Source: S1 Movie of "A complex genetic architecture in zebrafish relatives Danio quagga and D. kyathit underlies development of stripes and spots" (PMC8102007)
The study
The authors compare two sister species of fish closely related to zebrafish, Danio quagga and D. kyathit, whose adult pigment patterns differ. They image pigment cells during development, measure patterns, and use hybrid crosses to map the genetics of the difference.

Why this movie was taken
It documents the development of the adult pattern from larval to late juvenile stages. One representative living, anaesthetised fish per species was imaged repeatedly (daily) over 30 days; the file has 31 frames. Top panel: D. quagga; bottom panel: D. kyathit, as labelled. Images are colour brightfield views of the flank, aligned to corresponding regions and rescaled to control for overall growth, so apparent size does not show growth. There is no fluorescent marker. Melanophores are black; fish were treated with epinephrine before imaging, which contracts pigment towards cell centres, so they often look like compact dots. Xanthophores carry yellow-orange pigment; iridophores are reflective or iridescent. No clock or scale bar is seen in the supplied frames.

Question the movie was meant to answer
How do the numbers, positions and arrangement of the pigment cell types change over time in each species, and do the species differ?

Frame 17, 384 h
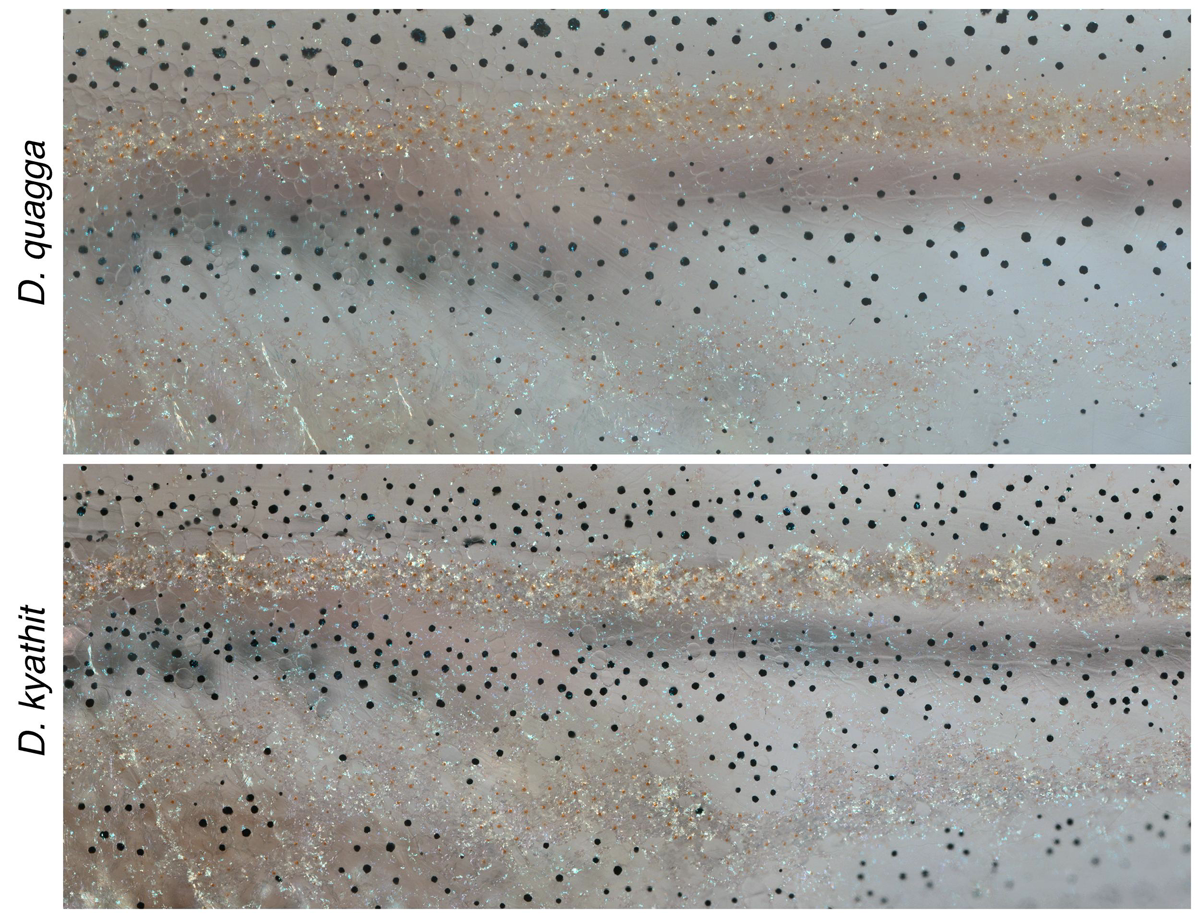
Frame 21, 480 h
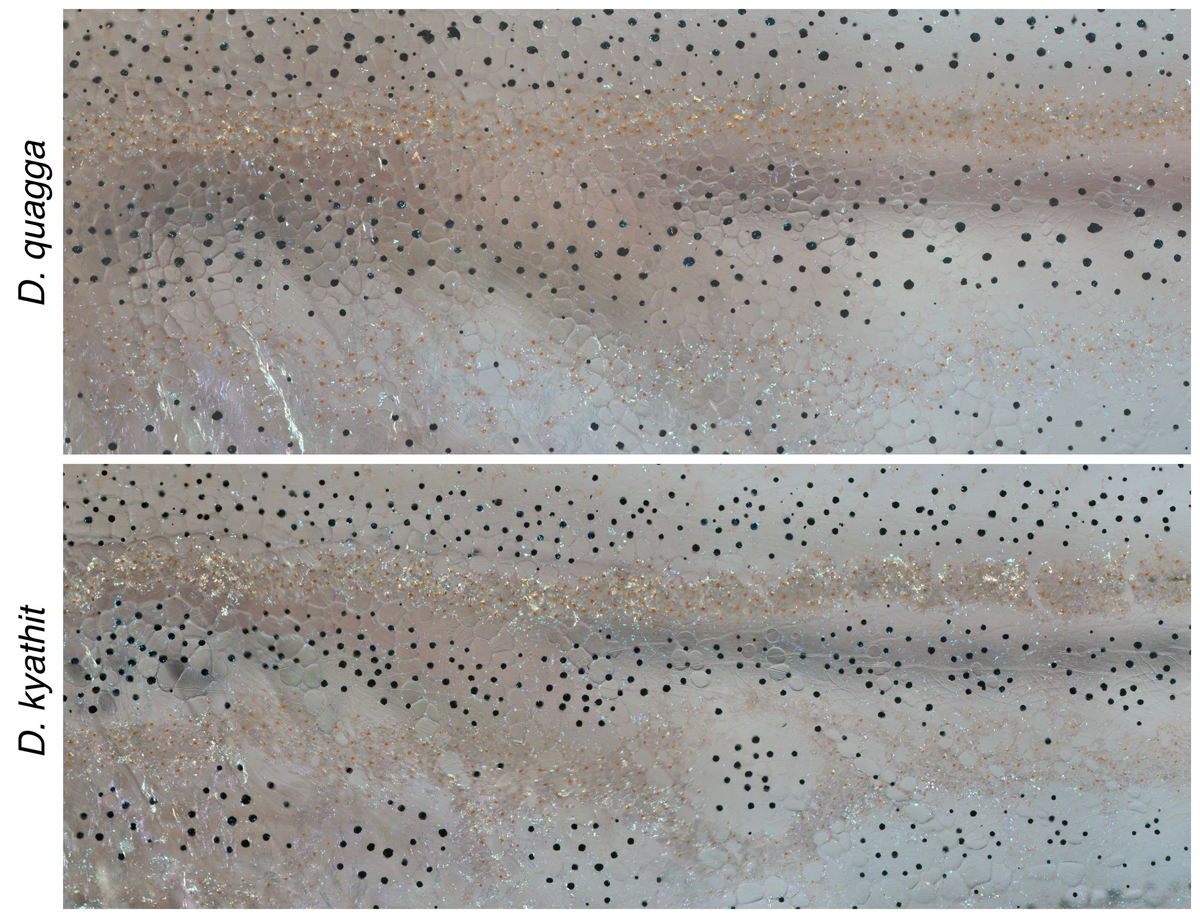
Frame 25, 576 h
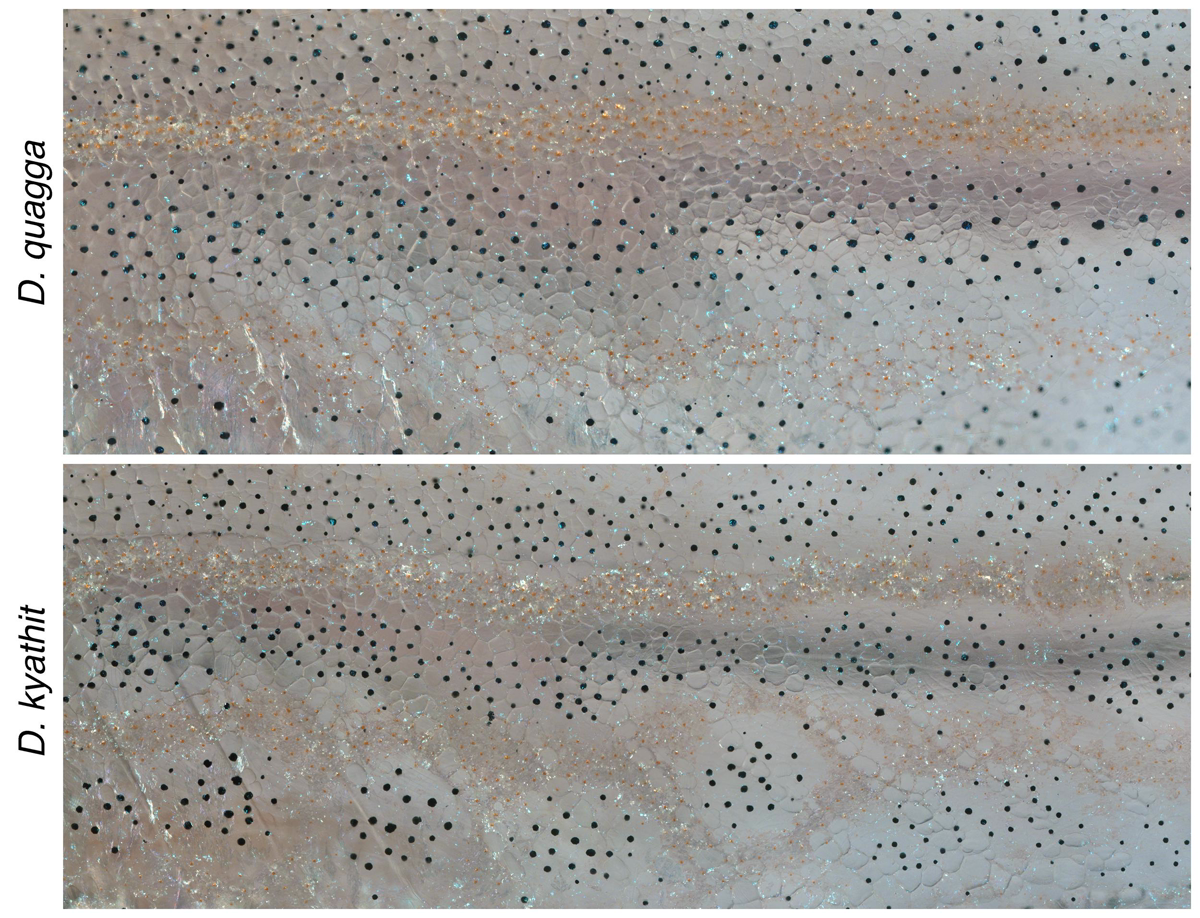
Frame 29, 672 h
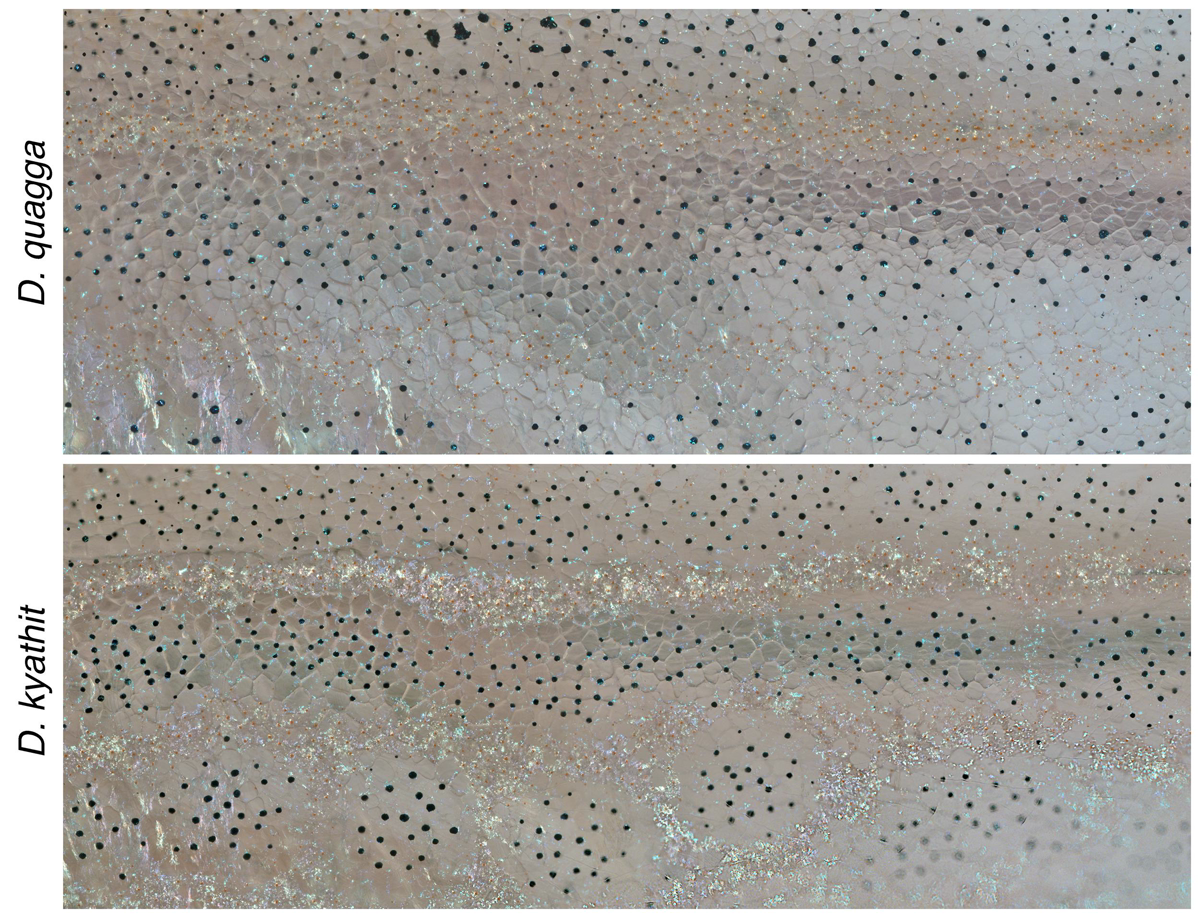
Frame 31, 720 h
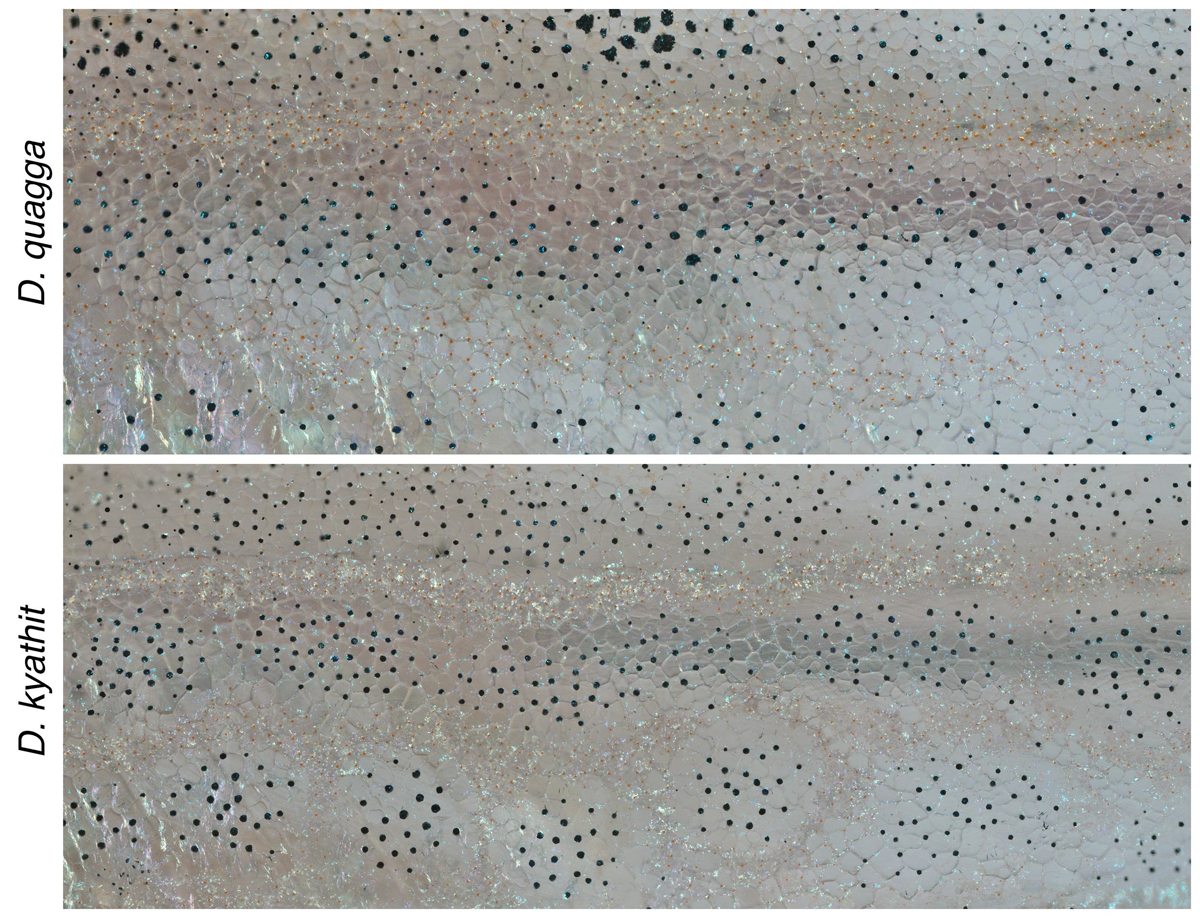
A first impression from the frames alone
The island derived from the belt occupies a vacancy in an evenly spaced row of ventral spots. In the frames from about 504 h, the D. kyathit ventral clumps and the island form one series with nearly even centre-to-centre spacing. Only the island sits more dorsally, and the most posterior clump is longer. Earlier frames show the island budding from the belt above, while the other clumps fill in below the second interstripe. Groups with different apparent origins therefore end in a common register. Inference: a spacing rule intrinsic to melanophore-xanthophore-iridophore interactions selects where groups persist, whatever stripe their cells came from. The island would then be a component of the spot row rather than a random fragment of the first ventral stripe. One fish cannot exclude coincidence.

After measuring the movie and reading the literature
A stray spot predates its gap below
In one growing spotted danio, a spot that split off the main dark stripe ends up above a gap in the row of spots below, but that gap could not be detected until after the spot had formed, so it was not shown to fill a ready-made hole.

Danio kyathit forms a dark belt below its first light stripe and breaks it into spots, while more spots arise lower on the flank. The first reader saw that an island budded from the belt sits over a gap in the lower row, and proposed that it fills a vacancy set by a spacing rule. Two tests that claim needs, phase in many fish and removal of the bud, cannot be run on one movie of one fish.

The final layout is partly as described. Frame 31 centres are 126, 340, 507, 684 (island), 900 and 1103 px. Spacing CV is 0.12 on five centres but 0.20 when the two composite clumps are split; the low value has P of 0.03-0.06 against random interspaces, and a near-central island P of 0.26-0.30. The island still lies about 47 px above its neighbours' line. The different origins hold: 9 of 20 island cells track to the belt bud at frame 11 and 4 more start near it by frame 14, against 3 of 117 cells of the other clumps starting that high at frame 11. The authors' circled cells agree.

The timing does not support a vacancy being filled. The bud is visible by 288-312 h and the island by 360-384 h. The ventral band beneath it shows no significant shortage of cells in 7 of 7 frames up to 384 h, and a shortage in 13 of 14 frames after. The gap opens mostly because the neighbouring clumps gain cells and this place does not. But the evidence is thin: 4-6 early cells, p values falling to 0.05, and tracks that end at the crop edge, beyond which another spot could lie.

One result goes against my own reading. The row's other gaps were already sparse in all seven of those early frames (p 0.011-0.034, with footprints chosen from the last frame). Some row organisation may therefore predate the island, and the first reader's prepattern is not excluded.

I favour the island coming first, with local exclusion leaving a gap below it, at about 45%; coincidence is about 35% and the vacancy reading 15%. Order is seen in one island; cause is untested. In adult stills rows are partly staggered, yet 1 of 2 fish in S1B has an intermediate element above a ventral spot.

The source paper shows this island and reports stripe subdivision, and a model aligns mutant spots in rows by local interactions. What is left is a timing detail in one fish. The authors' other three repeatedly imaged kyathit could test it.

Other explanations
1. Coincidence in one fish, helped by the crop and by how clumps are cut (about 35%). For: mid-gap phase P 0.26-0.30; non-overlap 13-16%; CV 0.20 when composite clumps are split. Against: five-centre CV somewhat low, P 0.03-0.06.
2. First reader's reading: row spacing set first, island fills a vacancy (about 15%, raised after). For: other future gaps sparse from frame 11 (p 0.011-0.034); central gaps 167 and 176; offset shrinks 93 to 47 px; island and clump origins do differ. Against: the one vacancy that matters was not detectable before frame 18; offset persists. Not excluded, because early power is low.
3. The island is only a second-tier fragment of the primary stripe, unrelated to the ventral row (about 5% as the whole account). For: a belt gap lies above it (profile). It overlaps with rival 1.
Artefact: fitted frame-to-frame shifts are mostly 5 px or less (dorsal 11 px at frames 12-13), too small to create the layout.

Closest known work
Nearest: PMC8102007 (source, opened in parts): same island, its belt origin and stripe subdivision are shown; what is left is only the timing of the gap below it and its phase, in one fish. PMC7384860 (opened, keyword passages): model in which mutant zebrafish spots align as 'pseudo-stripes' by local cell interactions; same principle, no island or inter-row phase in passages read. PMC4446668 (opened, passages): dense iridophore sheets interrupt dark stripes in schachbrett zebrafish; same kind of break-up, a mutant of another species. PMC8487636 (opened, passages): Danio pattern metrics including D. kyathit; passages read do not address phase. Abstracts only: PMC4296512 and PMC3711038 (mutants whose stripes break into spots), PMC11790173 (growth and Turing patterns).

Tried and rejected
My first claim, that no row organisation existed when the island formed, rested on variance/mean of binned counts. Footprint counts contradict it in part: the other gaps were already sparse, so I narrowed it to the gap under the island. I also dropped the claim that ventral cells under the island dwindled as evidence of loss: the y>375 list fell from 5-6 to 0-1, but the whole band changed little and tracks end at the crop edge. Clustering at 45-52 px merges posterior clumps or adds belt stragglers to the island, so spacing was checked at 38, 45 and 52. Island convergence toward the row is ambiguous because ventral clumps are cropped and frames rescaled. A belt/ventral correlation was truncated in output and is not used. Adult stills were judged by eye only.

